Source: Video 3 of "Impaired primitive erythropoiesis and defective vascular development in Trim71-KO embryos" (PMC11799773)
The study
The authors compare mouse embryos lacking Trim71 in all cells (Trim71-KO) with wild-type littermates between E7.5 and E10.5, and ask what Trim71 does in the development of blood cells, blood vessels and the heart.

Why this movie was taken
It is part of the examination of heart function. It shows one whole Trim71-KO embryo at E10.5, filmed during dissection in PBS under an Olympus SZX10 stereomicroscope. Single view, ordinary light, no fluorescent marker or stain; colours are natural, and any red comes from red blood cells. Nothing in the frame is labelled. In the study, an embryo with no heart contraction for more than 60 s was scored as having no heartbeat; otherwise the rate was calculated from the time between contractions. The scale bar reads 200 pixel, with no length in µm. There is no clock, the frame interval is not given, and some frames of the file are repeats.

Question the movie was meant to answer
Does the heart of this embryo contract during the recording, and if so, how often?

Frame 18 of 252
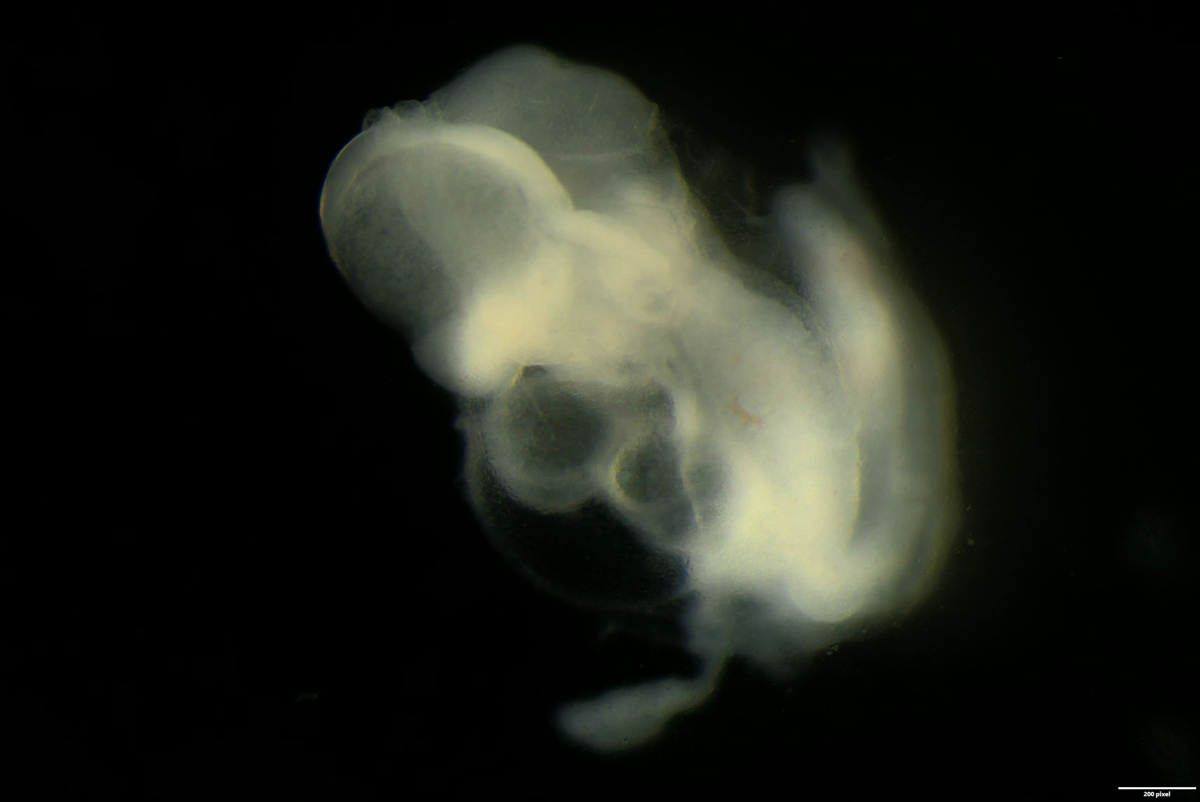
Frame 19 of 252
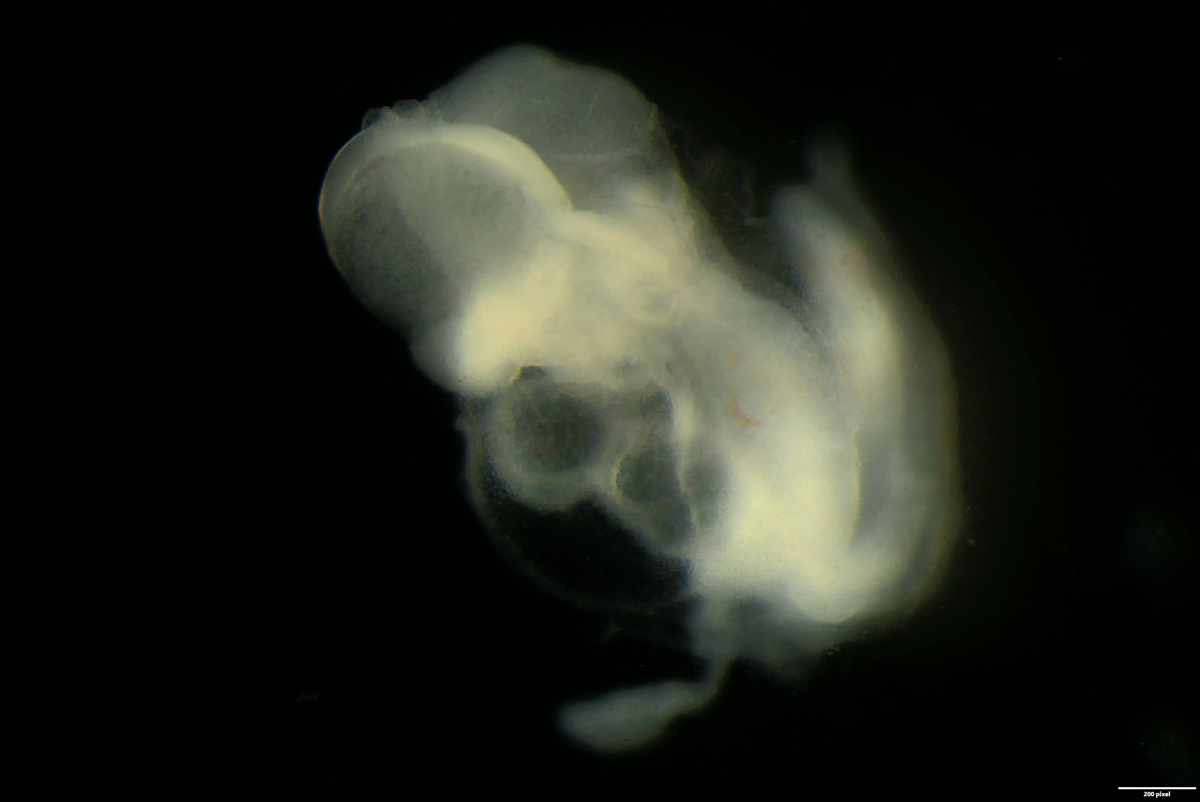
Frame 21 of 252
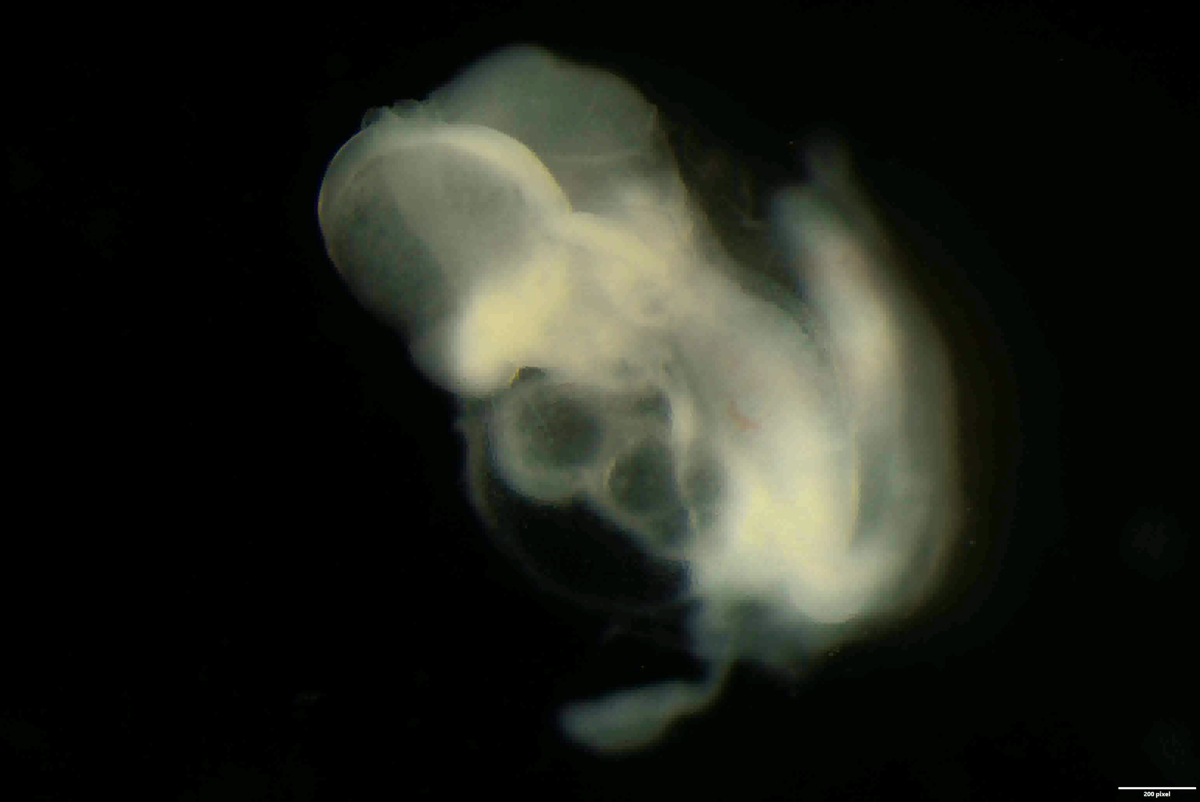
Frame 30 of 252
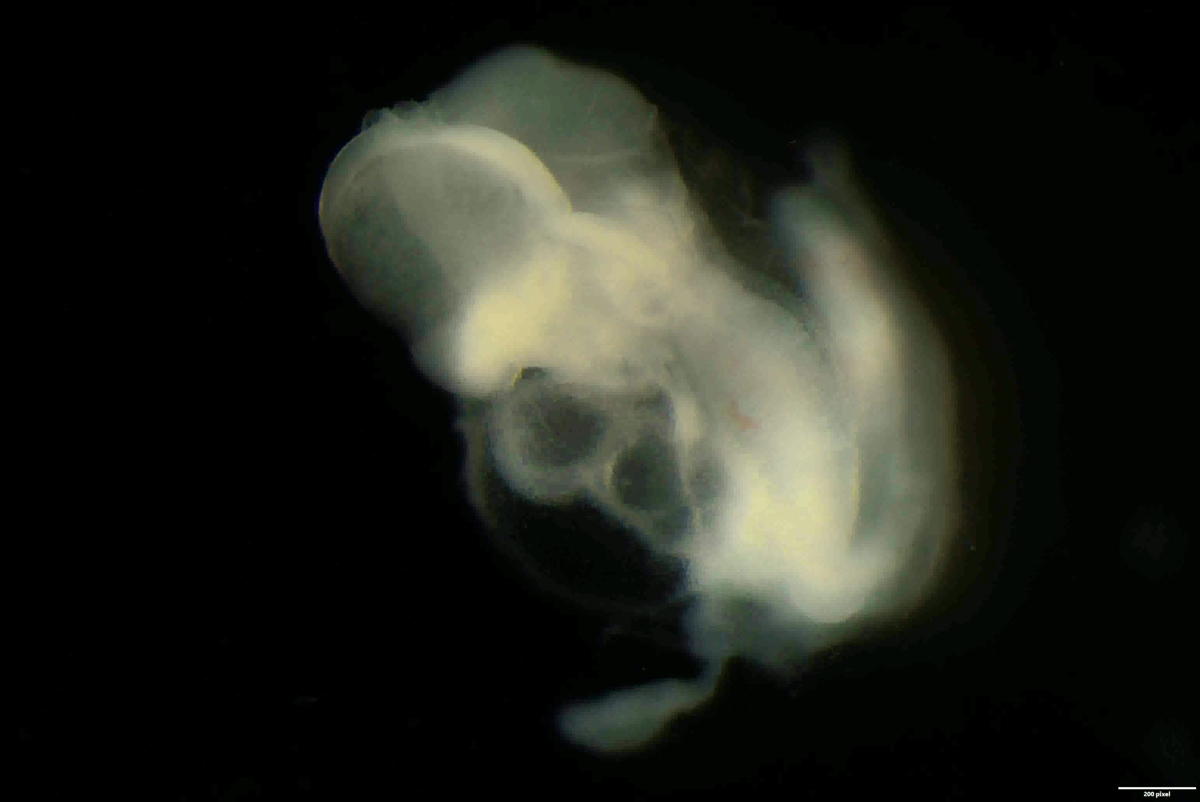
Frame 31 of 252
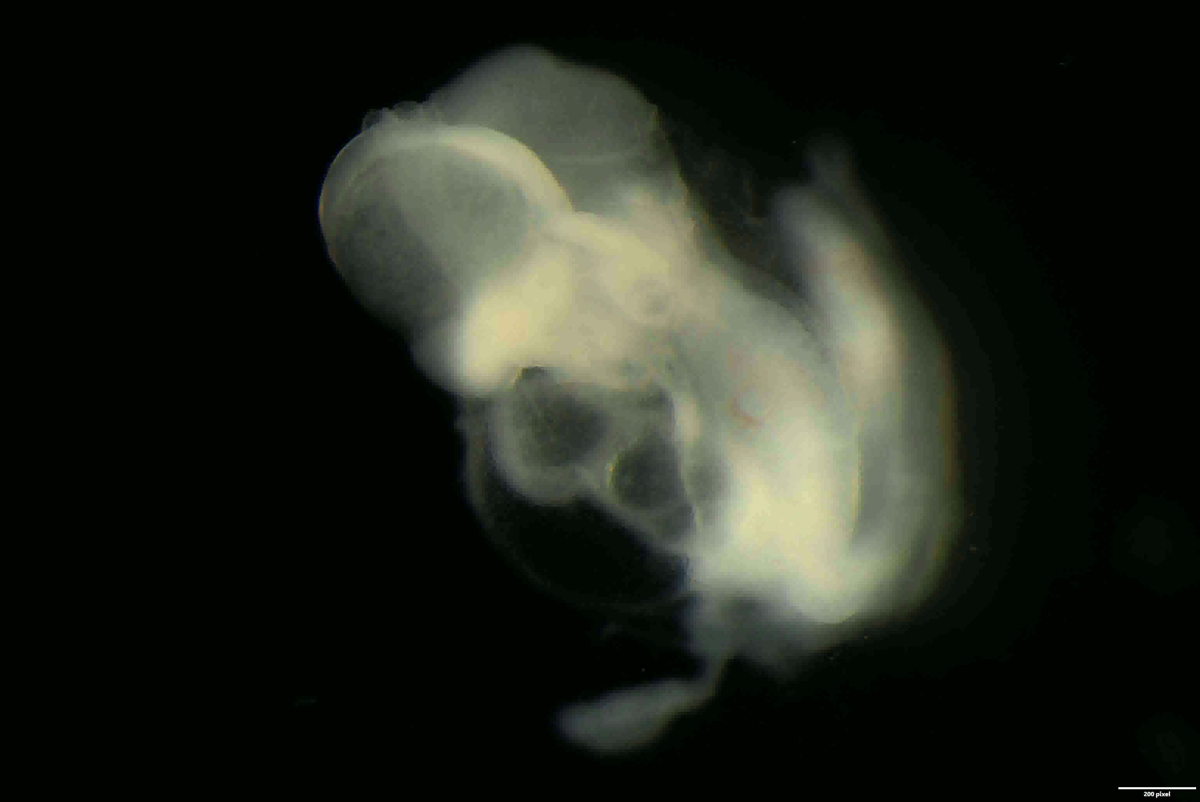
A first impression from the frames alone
The two chambers swap volume in each beat, so the heart may slosh fluid back and forth rather than pump it forward. Seen: when the chamber nearer the trunk narrows, the farther chamber's lower wall eases outward. When the farther chamber then shrinks, the nearer one opens and bulges toward it, slightly beyond its resting size, with its edge turned toward the shrinking neighbour. All three beats repeat this. Established: at E10.5 there are no mature leaflets, and the atrioventricular cushions normally limit backflow. Inference: overexpansion during the neighbour's contraction is what backflow through a poorly closing canal would produce. That could explain repeated beats without visible flow even though the muscle shortens. Venous filling, or the contracting chamber pulling its neighbour open, could look the same, and the chambers contain no red cells to show direction.

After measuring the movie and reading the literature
Heart chambers alternate; sloshing is not shown
In one slowly beating Trim71-mutant mouse embryo, the heart chamber nearer the trunk swells past its resting size while its neighbour contracts in all 3 beats, but the movie cannot show which way fluid moves, and one normal embryo shows a smaller and less certain version of the same sequence.

The tests that would settle the claim could not be run: there is no tracer, Doppler signal, section or depth view, and the one red streak near the heart is too degraded by compression to show direction. The movie can therefore show how walls move, not where fluid goes.

The alternating motion is real in 3 of 3 beats of this one mutant. The chamber nearer the trunk narrows to 0.84-0.90 of its resting outline, then reopens to 1.155-1.167 in the very frame where its neighbour is smallest, about 0.76. A separate lumen measure gives the same order. Repeated frames and compression steps do not explain it: the beats fall at different positions relative to the steps, and the mutant without a heartbeat stays within 1% in all 303 decoded frames.

Two details of the first reading are weaker than stated. The far chamber gains only 0.5-1% while the near one contracts. And equal exchange is not seen: the near gain above rest is about a fifth of the far projected loss, summed area drops about 15%, and a third compartment widens by about 10% in every beat. One projection does not give volume, so this weakens closed sloshing without excluding it. Indeed the summed area stays constant in the beating wild type, which shows that this sum cannot separate pumping from sloshing.

The wild-type movie is a partial control. Its blood-filled chamber shrinks to about 0.75 and then reaches 1.06-1.09 of rest in 4 of 4 complete beats by outline, and its long axis exceeds rest by 3-6%. But its short axis shows no sustained overshoot, the noisy ray measure exceeds rest clearly in only 1 of 4, its redness does not overshoot, and its neighbour moves only 3-4%. So overfilling after contraction is probably not peculiar to the mutant, while the mutant's larger overshoot may or may not be meaningful: one embryo each, with different view, stage and filling.

I favour, as inference, an ordinary atrium-then-ventricle beat with refilling from veins and by pull (about 60%), with backflow a live rival (about 30%). The nearest published case is medaka, where atrial expansion at the start of ventricular contraction accompanied visible regurgitation; early reversing flow is normal in zebrafish, and normal E9.25 mouse ventricles show retrograde flow too.

The paper scores only presence and rate of heartbeat, and the authors told a reviewer that cardiac development was not adequately examined. The motion is unreported there but of a known kind. That the heart sloshes instead of pumping is untested.

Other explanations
1. Backflow from the far to the near chamber as a major contributor (about 30%). For: exact timing in 3 of 3 mutant beats; overshoot larger than in the one WT; reversing flow is known before valves form in fish, and atrial expansion at the start of ventricular contraction marked regurgitation in medaka. Against: no more than about 20-39% of the far projected-area loss appears next door; WT outline overshoot has the same sign. No flow evidence for or against.
2. Closed sloshing with no net ejection (about 5%). Against: summed area falls about 15% and a third compartment takes part. This test is weak: in the WT, which has blood and a normal rate, summed area at near maximum is 0.997-1.007, so constancy of projected area does not separate pumping from sloshing.
3. Mostly tissue shift or pull without volume change (about 5%). For: the near right wall shifts too. Against: near area rises 16-20% by two methods.
4. Compression artefact (<1%): checks.

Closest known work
Nearest: PMC3936829 (opened in passages). In medaka with blood regurgitation the atrium expanded at the beginning of ventricular contraction. Same: wall-motion signature. Differs: fish, cold exposure, and blood cells showed the backflow; controls without regurgitation were available.
PMC2773122 (opened): normal zebrafish have reversing AV flow before valves form. Differs: flow measured, fish.
PMC7403774 (opened): normal E9.25 mouse ventricles show forward and retrograde flow by OCT. Differs: not atrial filling, not mutant.
PMC3573061 (opened): KLF2-/- E10.5 embryos have AV cushion defects with higher cardiac output but lower descending-aorta velocity. Differs: ultrasound, another gene.
Left as new: only that this wall motion occurs in one Trim71-KO embryo.

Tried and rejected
Simple edge tracking jumped between edges on several lines. The trunk red streak failed as a flow tracer because its position and strength step with compression blocks. WT redness does not overshoot after contraction, although brightness does; redness also drifts down through the movie, so it is no flow measure. Summed area as a conserved quantity falls about 15% in the mutant but stays constant in the beating WT, so I no longer use it as a test of pumping. My earlier view that the WT comparison is decisive was withdrawn after checks. In WT the neighbour widens 4% while the red chamber contracts, which the mutant hardly shows; leakage of the flow field across the shared wall could cause this. The first crop missed the heart.

